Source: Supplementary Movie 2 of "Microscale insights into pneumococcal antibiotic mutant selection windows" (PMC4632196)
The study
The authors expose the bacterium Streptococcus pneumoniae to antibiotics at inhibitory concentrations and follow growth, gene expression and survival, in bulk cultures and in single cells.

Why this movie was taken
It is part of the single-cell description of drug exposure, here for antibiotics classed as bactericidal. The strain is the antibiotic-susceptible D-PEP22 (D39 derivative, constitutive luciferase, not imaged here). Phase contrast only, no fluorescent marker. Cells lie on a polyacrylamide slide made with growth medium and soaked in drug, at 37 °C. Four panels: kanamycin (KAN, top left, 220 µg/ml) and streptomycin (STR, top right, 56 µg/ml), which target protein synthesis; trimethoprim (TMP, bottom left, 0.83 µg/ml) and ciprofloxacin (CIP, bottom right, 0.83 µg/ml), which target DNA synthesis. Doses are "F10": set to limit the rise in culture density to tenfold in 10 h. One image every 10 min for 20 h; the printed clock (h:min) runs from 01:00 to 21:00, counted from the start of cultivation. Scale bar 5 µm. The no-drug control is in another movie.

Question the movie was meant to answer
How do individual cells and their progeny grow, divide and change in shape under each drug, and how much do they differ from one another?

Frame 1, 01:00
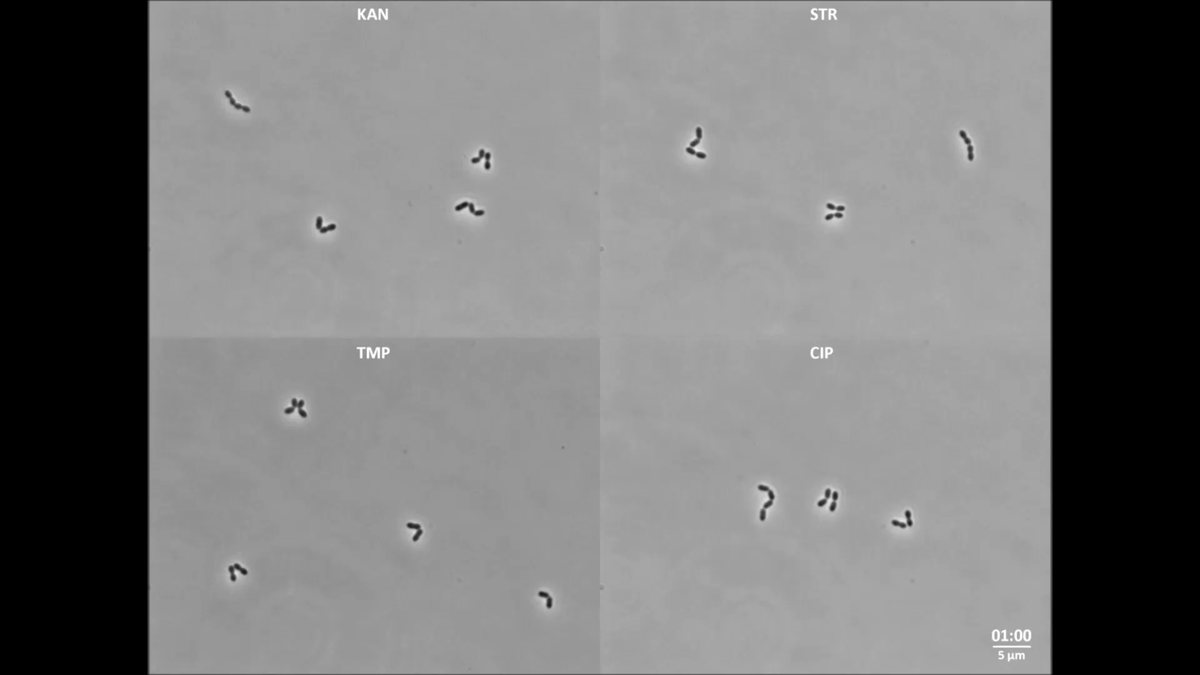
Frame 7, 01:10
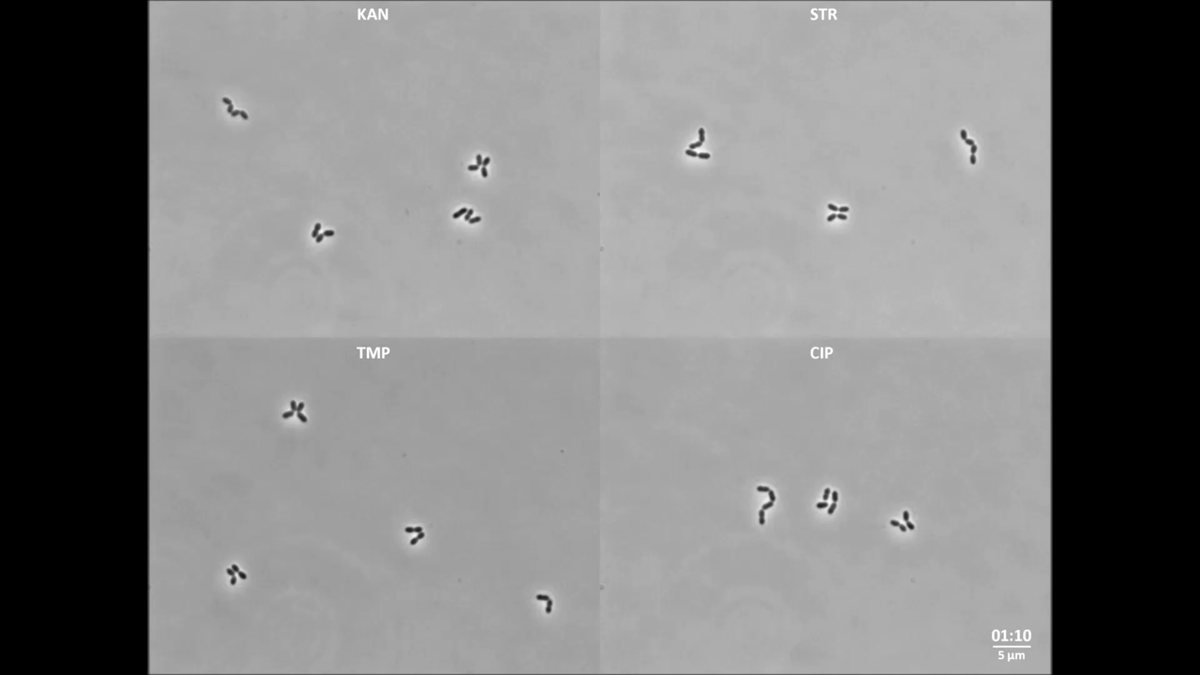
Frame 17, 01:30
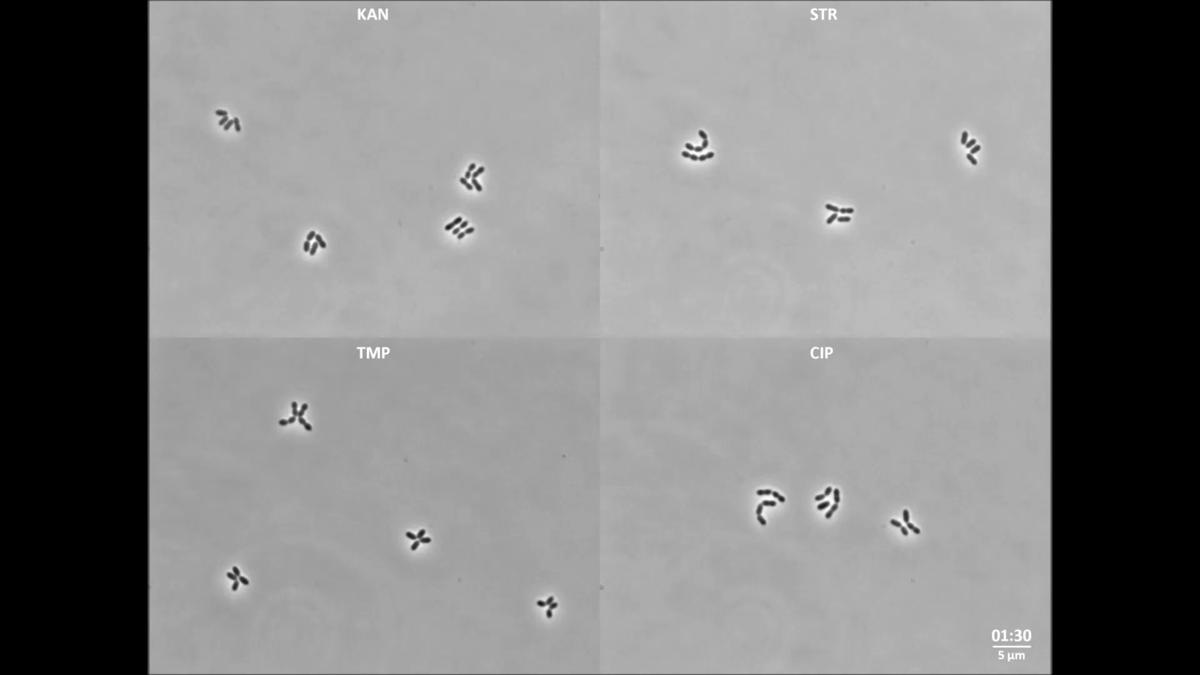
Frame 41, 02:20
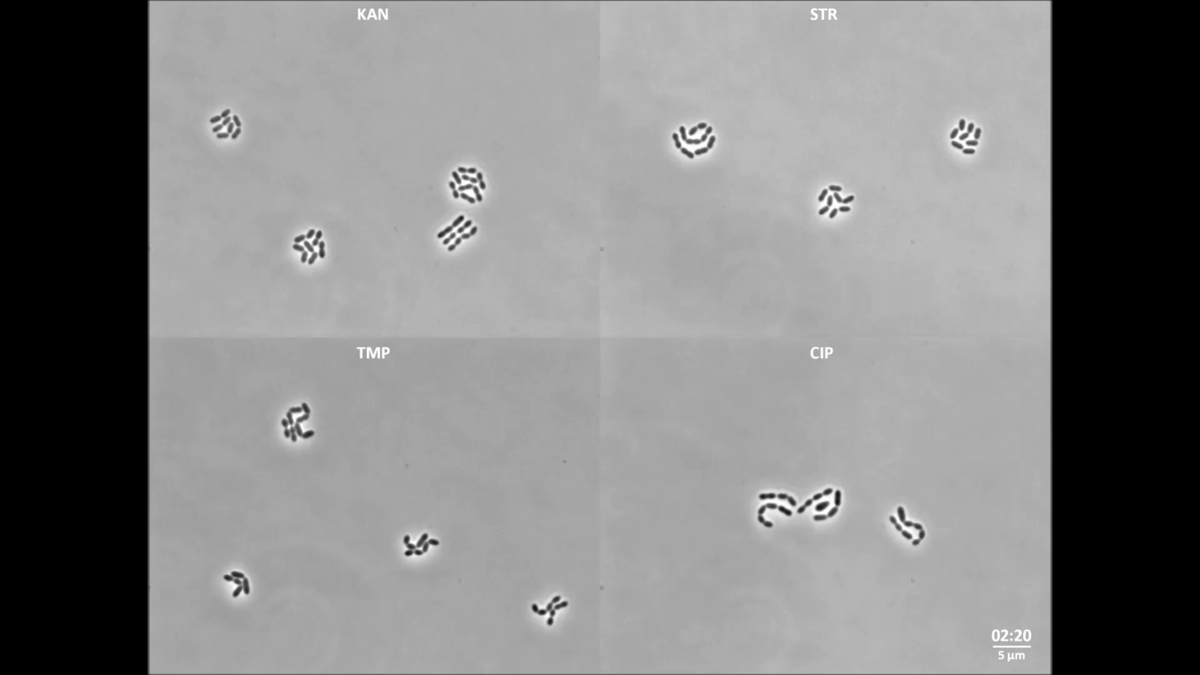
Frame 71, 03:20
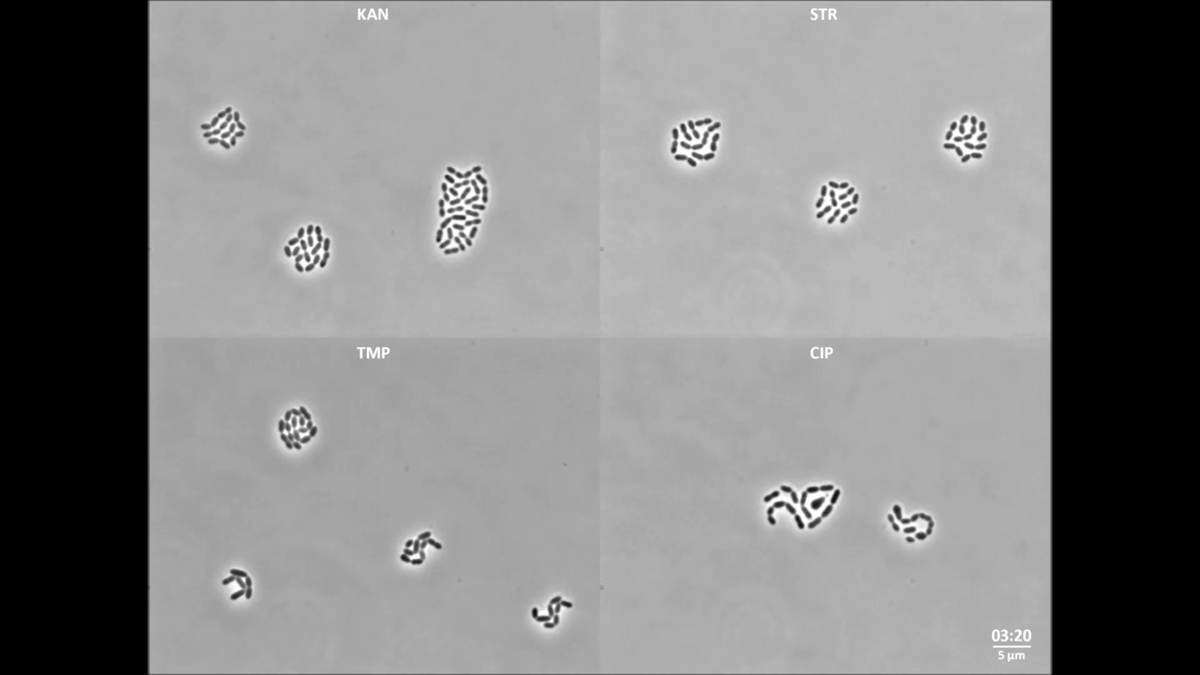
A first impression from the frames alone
Growth at the F10 dose is front-loaded and decays into arrest, rather than being slow and steady. Seen: aminoglycoside patches gain about 1.7-fold area in 50 min early on, about two thirds in the next hour, a half to two thirds in the following 90 min, a quarter to a third in two hours, and a tenth or less afterwards. Background: F10 is set by a tenfold rise in culture density over 10 h. Inference: a tenfold rise can come from a few near-normal divisions followed by near arrest. A bulk yield criterion would then describe a transient and not a reduced steady growth rate, which matters for how many divisions are available for mutants to arise. Slow aminoglycoside entry or accumulating mistranslated protein could cause the decay.

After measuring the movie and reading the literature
Aminoglycoside-treated pneumococci divide early, then stall
Under kanamycin or streptomycin all six patches of pneumococci made most of their growth in the first few hours and then stopped, which is the delayed arrest that the paper itself describes and plots.

What could not be tested comes first: why growth stops. No movie pre-exposes cells, and nothing marks drug entry, mistranslation or death on the slide. Each aminoglycoside has one field.

What is seen is clear. All six patches, three on kanamycin and three on streptomycin, grow early and then stop: 0.61-0.71 per hour between 1.17 and 3 h, at most 0.06 by 8-10 h, about zero afterwards. A constant low rate, which would have refuted the reader, fails in all six. About three quarters of the doublings made by 10 h are done by 4 h, at any threshold tried. Coccus counts show that the early gain is mainly division; later gain is partly cell enlargement.

Some measurements cut against a simple story. Early growth is only about 55-70% of the untreated rate, so 'near-normal' is loose. Steady growth until 1.8-3.2 h followed by decay fits all six patches better than decay from the start; this reverses my first reading and agrees with the authors' word 'delay'. Early slowing also occurs in 8 of 8 bacteriostat regions, and arrest also in 4 of 4 trimethoprim and 2 of 2 ciprofloxacin patches, so neither is peculiar to aminoglycosides.

Slide ageing is unlikely. Five of eight bacteriostat regions, at least one per drug, still grow at 0.14-0.18 per hour at 15-20.8 h; three stop or vanish. Both control patches and both HRP control patches show no early slowing. The controls in Movies 4 and 5 are one field and count once.

The source paper already says this: bactericides 'arrested growth with a delay', with near-perfect synchrony for aminoglycosides. Figure 1d,f plots the density plateau and killing, Figure 2c shows stills, Supplementary Figures 1-2 cover doses and inocula, Supplementary Figure 3 shows recovery lost between 1 and 2 h of exposure, and Figure 6 draws the scheme. The Discussion covers mutant supply. Nearest outside the source is PMC12607625, which reports the same rule in E. coli.

The reader is right that an F10 yield can describe a transient for these two drugs. The mechanism remains inference: the Methods cite mistranslated membrane proteins letting in more drug. The small remainder is that area still rises 1.6-2.3-fold from 4 to 10 h, when liquid kanamycin cultures had no colony-formers. That crosses two set-ups. Interest is low.

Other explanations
1. Slide ageing, drying or nutrient loss (about 0.04). Against: 5/8 bacteriostat regions grow at 15-20.8 h; the same time course occurs in liquid. For: 3/8 bacteriostat regions do stop, though each panel keeps at least one growing; slides are not the same slide.
2. Segmentation, focus or display artefact (about 0.02). Against: three threshold fractions agree, fixed and adaptive thresholds agree, counts rise in parallel, visible by eye.
3. Crowding in the microcolony (about 0.02). Against: larger control colonies keep growing.
4. Drug still diffusing to the cells early on. Possible minor contribution; slides were soaked 2 h and imaging starts at 1 h, and liquid cultures show the same delay. Not tested directly.
5. A slowdown shared by all drug slides. Partly real: 8/8 bacteriostat regions also slow between 1.17-2 h and 4-6 h (0.33-0.55 to 0.15-0.34 /h), so early slowing is not aminoglycoside-specific. Arrest is not aminoglycoside-specific either: 4/4 TMP and 2/2 CIP patches are near zero or negative by 10-15 h.

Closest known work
PMC4632196 (source, opened): same cells, same result, stated in words for the slides and plotted in bulk. Left as new: only fitted rates per patch.
PMC12607625 (opened in passages): nearest other paper. E. coli, 15 drugs including streptomycin and gentamicin, bulk growth below or near the MIC; cidal drugs leave initial growth rate unchanged and then slow abruptly, static drugs lower it at once, with a damage-accumulation model. Differs in species, dose and bulk assay.
PMC9053816 (opened in passages): E. coli and kanamycin, growth levels off soon after exposure and viability falls 5-6 orders in the first hour; faster arrest.
PMC7406350 (opened in passages): E. coli and kanamycin, calcium transients at a mean of 1.64 h; killing needs membrane voltage, not simply uptake.
PMC5296603 (opened in passages): background only.

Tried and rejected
Constant low rate: rejected in 6/6. Smooth decay with no steady phase: loses to steady-then-decay in 6/6. Slide ageing: disfavoured by 5/8 bacteriostat regions and liquid data; 3/8 stopped. Threshold or display artefact: rejected. Isolated shading frames (TMP about 15.5 h, TET about 3 h) are not biology. Control area after about 4-5 h not used, since the colony leaves the field. Could not be run: pre-exposure before mounting, uptake, mistranslation or viability on the slide. No independent repeat field for KAN or STR.

